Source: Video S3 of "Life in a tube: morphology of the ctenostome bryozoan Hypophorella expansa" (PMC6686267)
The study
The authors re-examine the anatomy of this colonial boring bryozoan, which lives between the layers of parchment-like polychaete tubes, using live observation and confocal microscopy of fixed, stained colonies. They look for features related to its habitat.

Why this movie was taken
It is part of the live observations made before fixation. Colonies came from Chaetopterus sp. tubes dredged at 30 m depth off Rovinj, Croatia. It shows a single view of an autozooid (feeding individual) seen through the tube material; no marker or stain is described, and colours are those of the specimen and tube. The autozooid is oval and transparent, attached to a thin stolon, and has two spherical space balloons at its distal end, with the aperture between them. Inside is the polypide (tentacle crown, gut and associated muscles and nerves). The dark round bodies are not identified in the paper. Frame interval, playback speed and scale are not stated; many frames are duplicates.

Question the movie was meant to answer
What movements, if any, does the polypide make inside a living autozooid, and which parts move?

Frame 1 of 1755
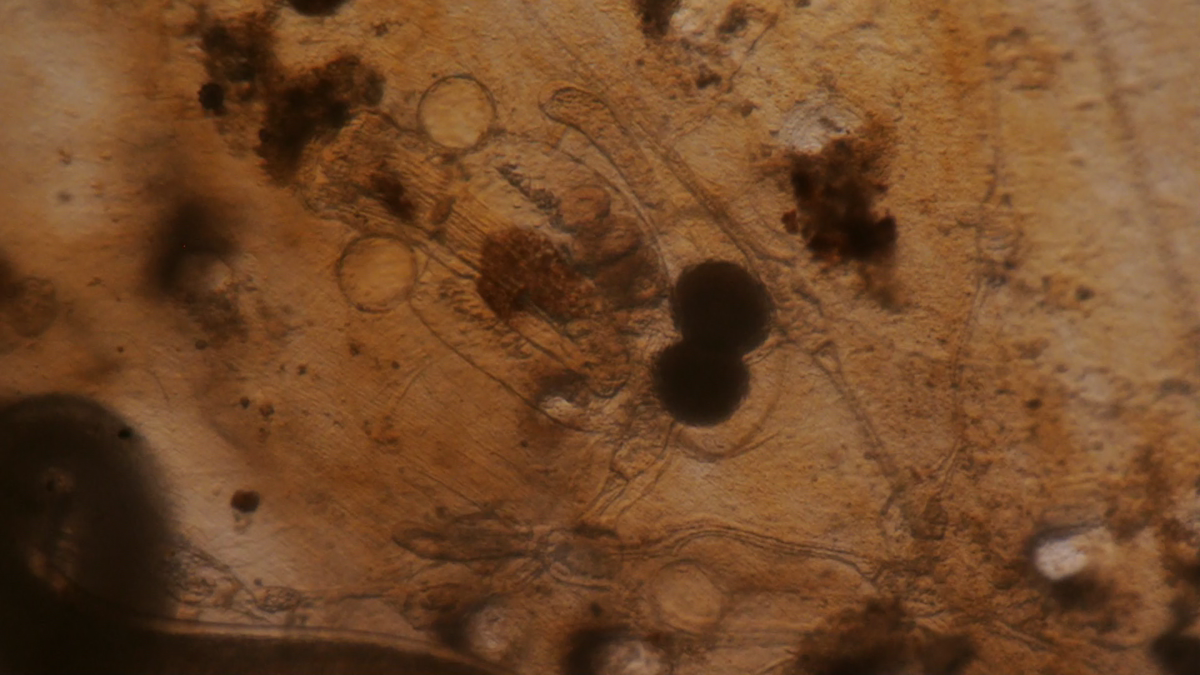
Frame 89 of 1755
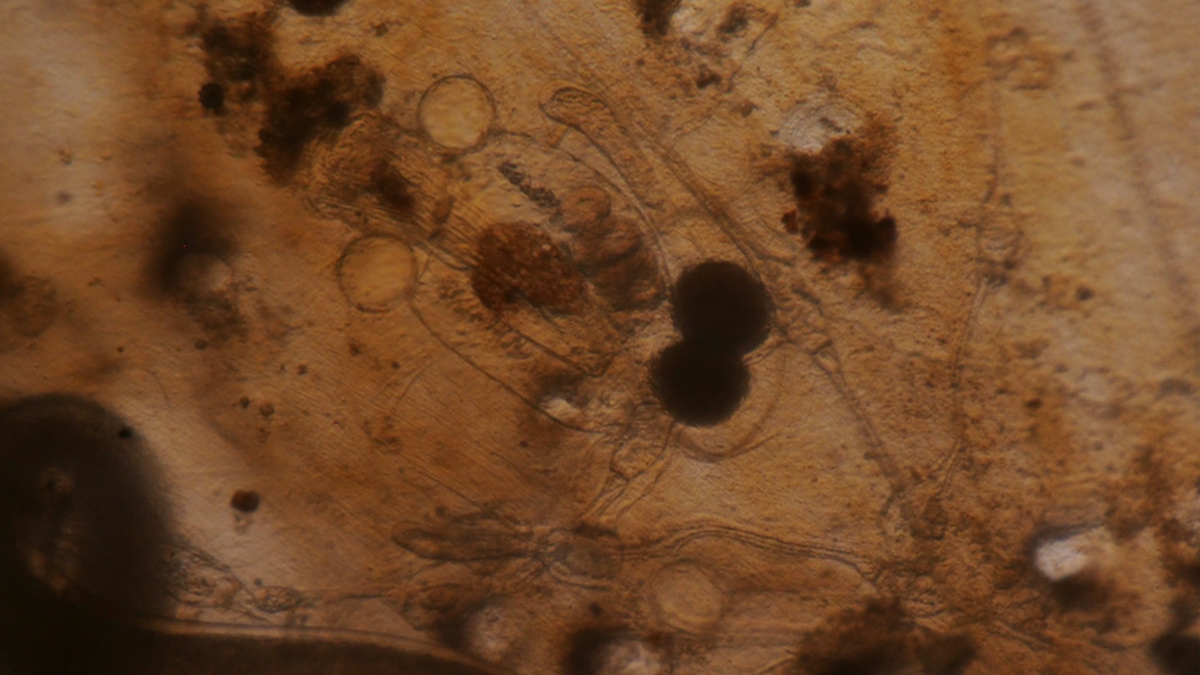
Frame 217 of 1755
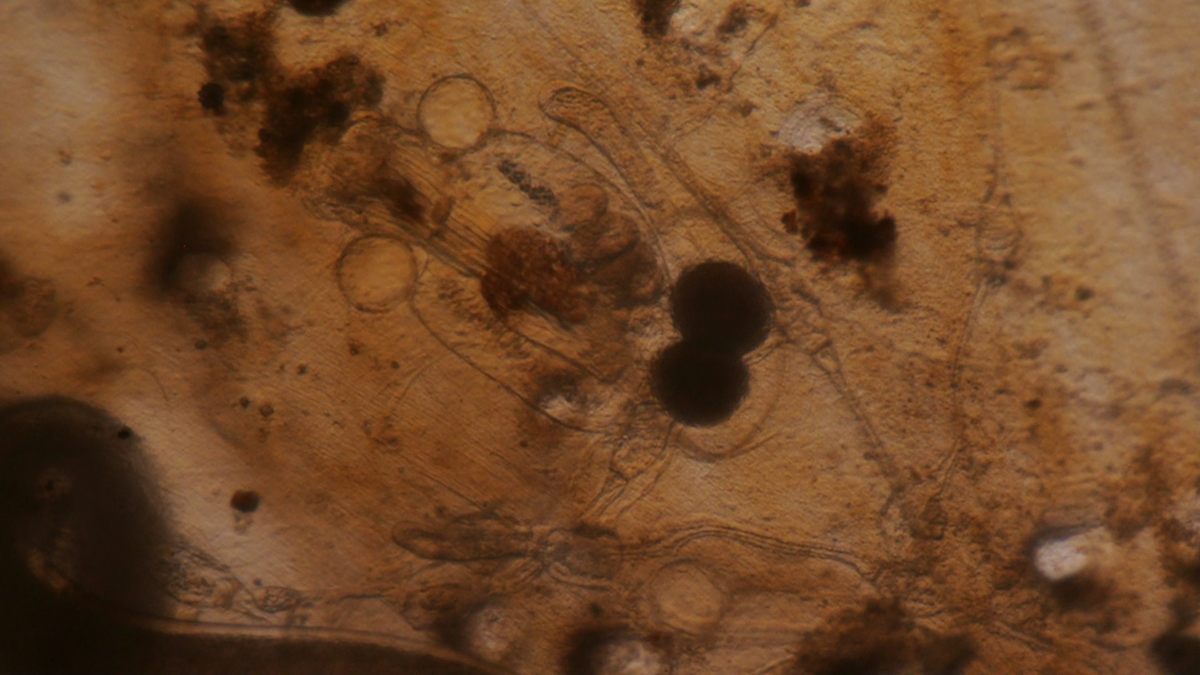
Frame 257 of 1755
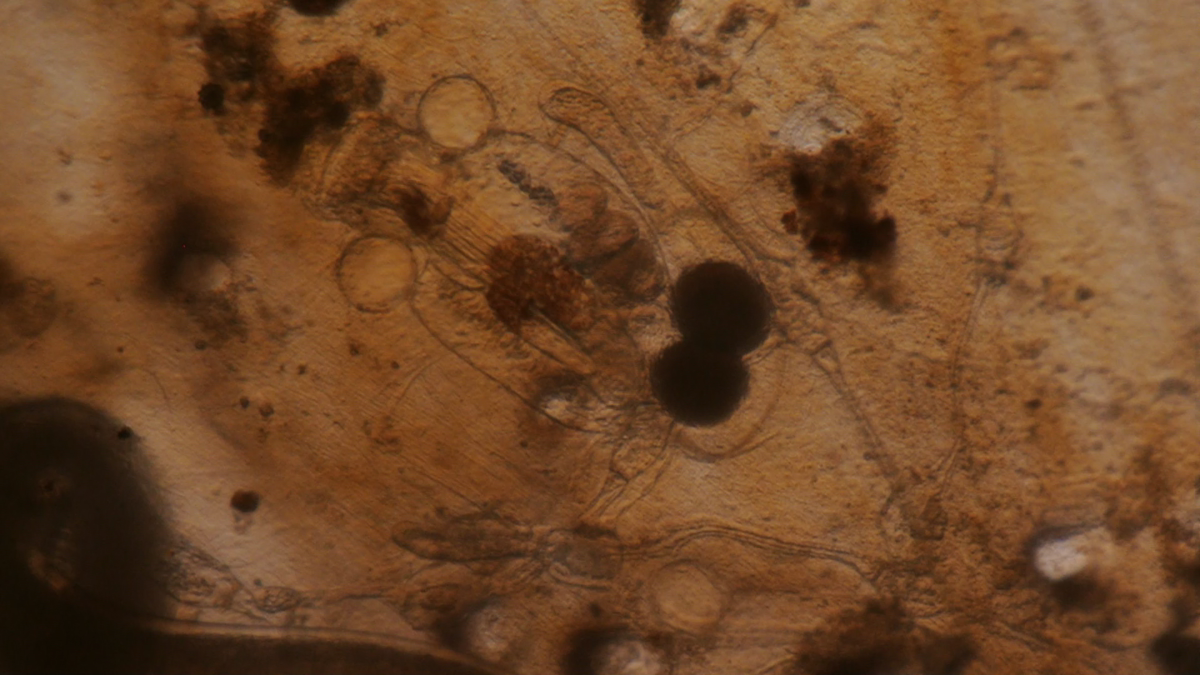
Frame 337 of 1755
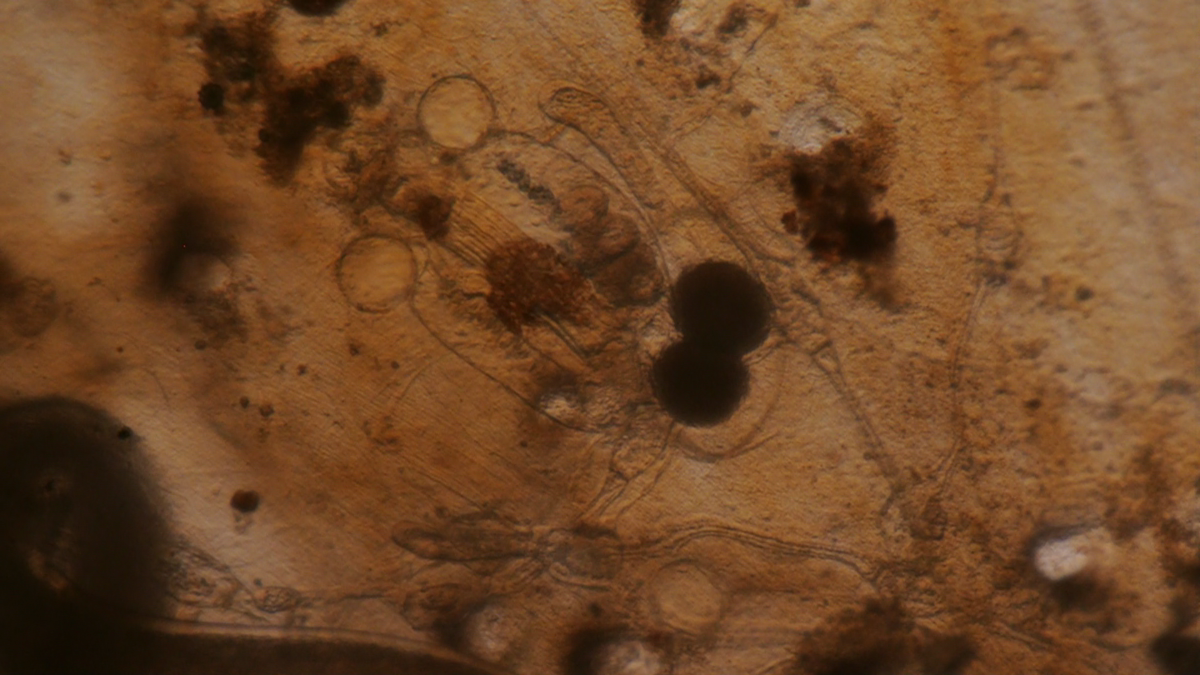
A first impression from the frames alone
The retracted polypide seems to have two resting postures, and the fourth push restores the starting one. At the start (1-217) the dark apertural core lies distal to the small brown body, with a visible gap and a splayed bundle of strands. From 257 to 1352 it sits over that body as a compact cap, and the tentacle strands form a short, straight block. After 1405 the core returns to almost its starting place and stays there, with the gut slightly farther distal than at frame 1. Pushes two and three reach only part way and fall back. The notes called the fourth push an incomplete protrusion. It may instead be a return from a deep guarded posture to a shallow ready posture. Two holding postures are an inference: intermediate positions are visited, but only these two are held long.

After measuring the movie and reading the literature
A hidden animal's entrance stays where pushed
In one withdrawn tube-dwelling bryozoan, after each of four outward pushes the folded entrance stayed near where the push had left it while the gut slid back, and the entrance spent most of the film in either a deep or a shallow range, but with a single round trip between them two true resting postures are not shown.

What cannot be tested comes first. The claim of two resting postures needs repeated visits to the same two depths, several zooids, and known disturbance. This film offers one zooid, one entry to depth and one exit, with no stimulus record, and neither of the two other movies opened repeats it.

This bryozoan withdraws by retractor muscles and is pushed out again by body-fluid pressure. Between body and borehole lies an infolded entrance, the vestibule, closed by the diaphragm. The reported movement is real: fixed objects stay nearly still and in focus for most of the film. The dark apertural core rests at 113-118 px. One pull takes it to 133, from which it slides to 122; a second takes it to 147. It stays between 141 and 158 px for about 1,100 frames. Pushes near 625 and 1040 shift it about 7 px; a push at 1375 carries it from 140 to 114 and it ends near 105. Only 3% of samples lie between 120 and 139 px.

So the core does occupy two ranges. But the gut shows little sign of two peaks; 142-144 px is held as long as the starting depths; and the ending overshoots the start by 11 px. Nor do the two weak pushes fall back by themselves: 0 of 2 did, both being ended by abrupt pulls. Only the single weak pull partly recoiled. In Video S2 another zooid's gut halts at a graded series of depths, although its entrance cannot be seen. A test for hysteresis depended on how the gut was measured and is not established.

What survives is narrower. After 4 of 4 outward pushes in this zooid the gut slid back about 4-10 px while the entrance moved back 4 px or less, or continued outward. That is seen; whether muscles hold it, or it merely stays put, is untested. Changes in caecum shape could also mimic part of the gut's sliding, since the lophophore base was not tracked.

The source paper shows the same unfolding in Fig. 7 and contrasts closed and stretched vestibules, but describes no held intermediate. A later paper calls vestibular inversion little known. Partial protrusion is ordinary in bryozoans (established knowledge). I rate this a new case of a known kind, most simply a withdrawal followed by stepwise, incomplete re-emergence. 'Guarded' and 'ready' remain untested labels.

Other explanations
(1) Ordinary withdrawal followed by stepwise, incomplete re-protrusion, any depth possible. For: sharp pulls and slower pushes, several plateau levels, one excursion must give two lumps, overshoot, graded S2 depths. Against: almost no time in the 120-139 gap. About 55%, compatible with the entrance staying where it is left. (2) Two-state entrance with hysteresis. For: by intensity edge the gut is at 220-230 with the core either at 112-118 or 142. Against: by segmented caecum edge only 3% of samples overlap, and push two stopped at 233.5-235 against 233 at start, so a steep single-valued relation also fits; by centroid 9% of deep and 30% of shallow samples overlap. About 20%. (3) Gut sliding is a caecum shape change, not polypide movement: caecum area changes during the film and the lophophore base was not tracked. This would weaken the decoupling; about 25%, not exclusive. (4) Focus, drift or splice: fixed objects steady and equally sharp 250-1650 and the ovary jerks at the pulls. Under 2%. (5) Disturbance by observer or light: jitter at 1-112, no global jerk at 217 or 250; no stimulus record, untestable.

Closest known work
Nearest opened: PMC6686267 (source; passages and three figures): same apparatus and same outward unfolding (Fig. 7). New here: that in one zooid the unfolding is stopped and held at several depths without emergence, and that the gut slides back while the entrance does not. PMC7496372 (opened, passages): says vestibular wall inversion in protruded versus retracted zooids is little known; no measurements. PMC5992719 (opened, passages): apertural muscles of 15 ctenostomes, fixed. PMC10689564 (opened, passages): collar shuts the vestibulum in retracted Penetrantia; static. PMC11258195 (opened, passages): Immergentia aperture anatomy; no live postures. PMC11179354 (opened, passages): live Penetrantia growth and first protrusion. PMC11418027 (opened, passages): 'zooid states' means feeding, regressed or dead. Classic behaviour papers (Winston 1978; Shunatova & Ostrovsky), seen only as citations, were not available; from memory they treat partial protrusion, so priority is uncertain.

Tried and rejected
My own first statement that weak pushes relax back was wrong: both were ended by abrupt pulls. Plain template tracking of the core failed when its shape changed (NCC down to 0.26, shifts pinned at the limit); thresholded centroids at three levels agree within a few px during most of the film, but differ by up to about 8 px in parts of 80-200. Gut template tracking jumps between texture matches and hit its window limit near 750. Intensity gut edge jumps near 80-100. Segmented caecum area changes abruptly near 745 and flickers near 1250-1340, though its edge correlates 0.95 with the intensity edge. Hysteresis from the intensity edge was not upheld by the segmented edge. The two-component mixture is not proof: samples are serially dependent and BIC improves to six components. S2 pellet tracking is valid only after about frame 740. Calling the small brown body a faecal pellet is a guess. One script failed on an argument.

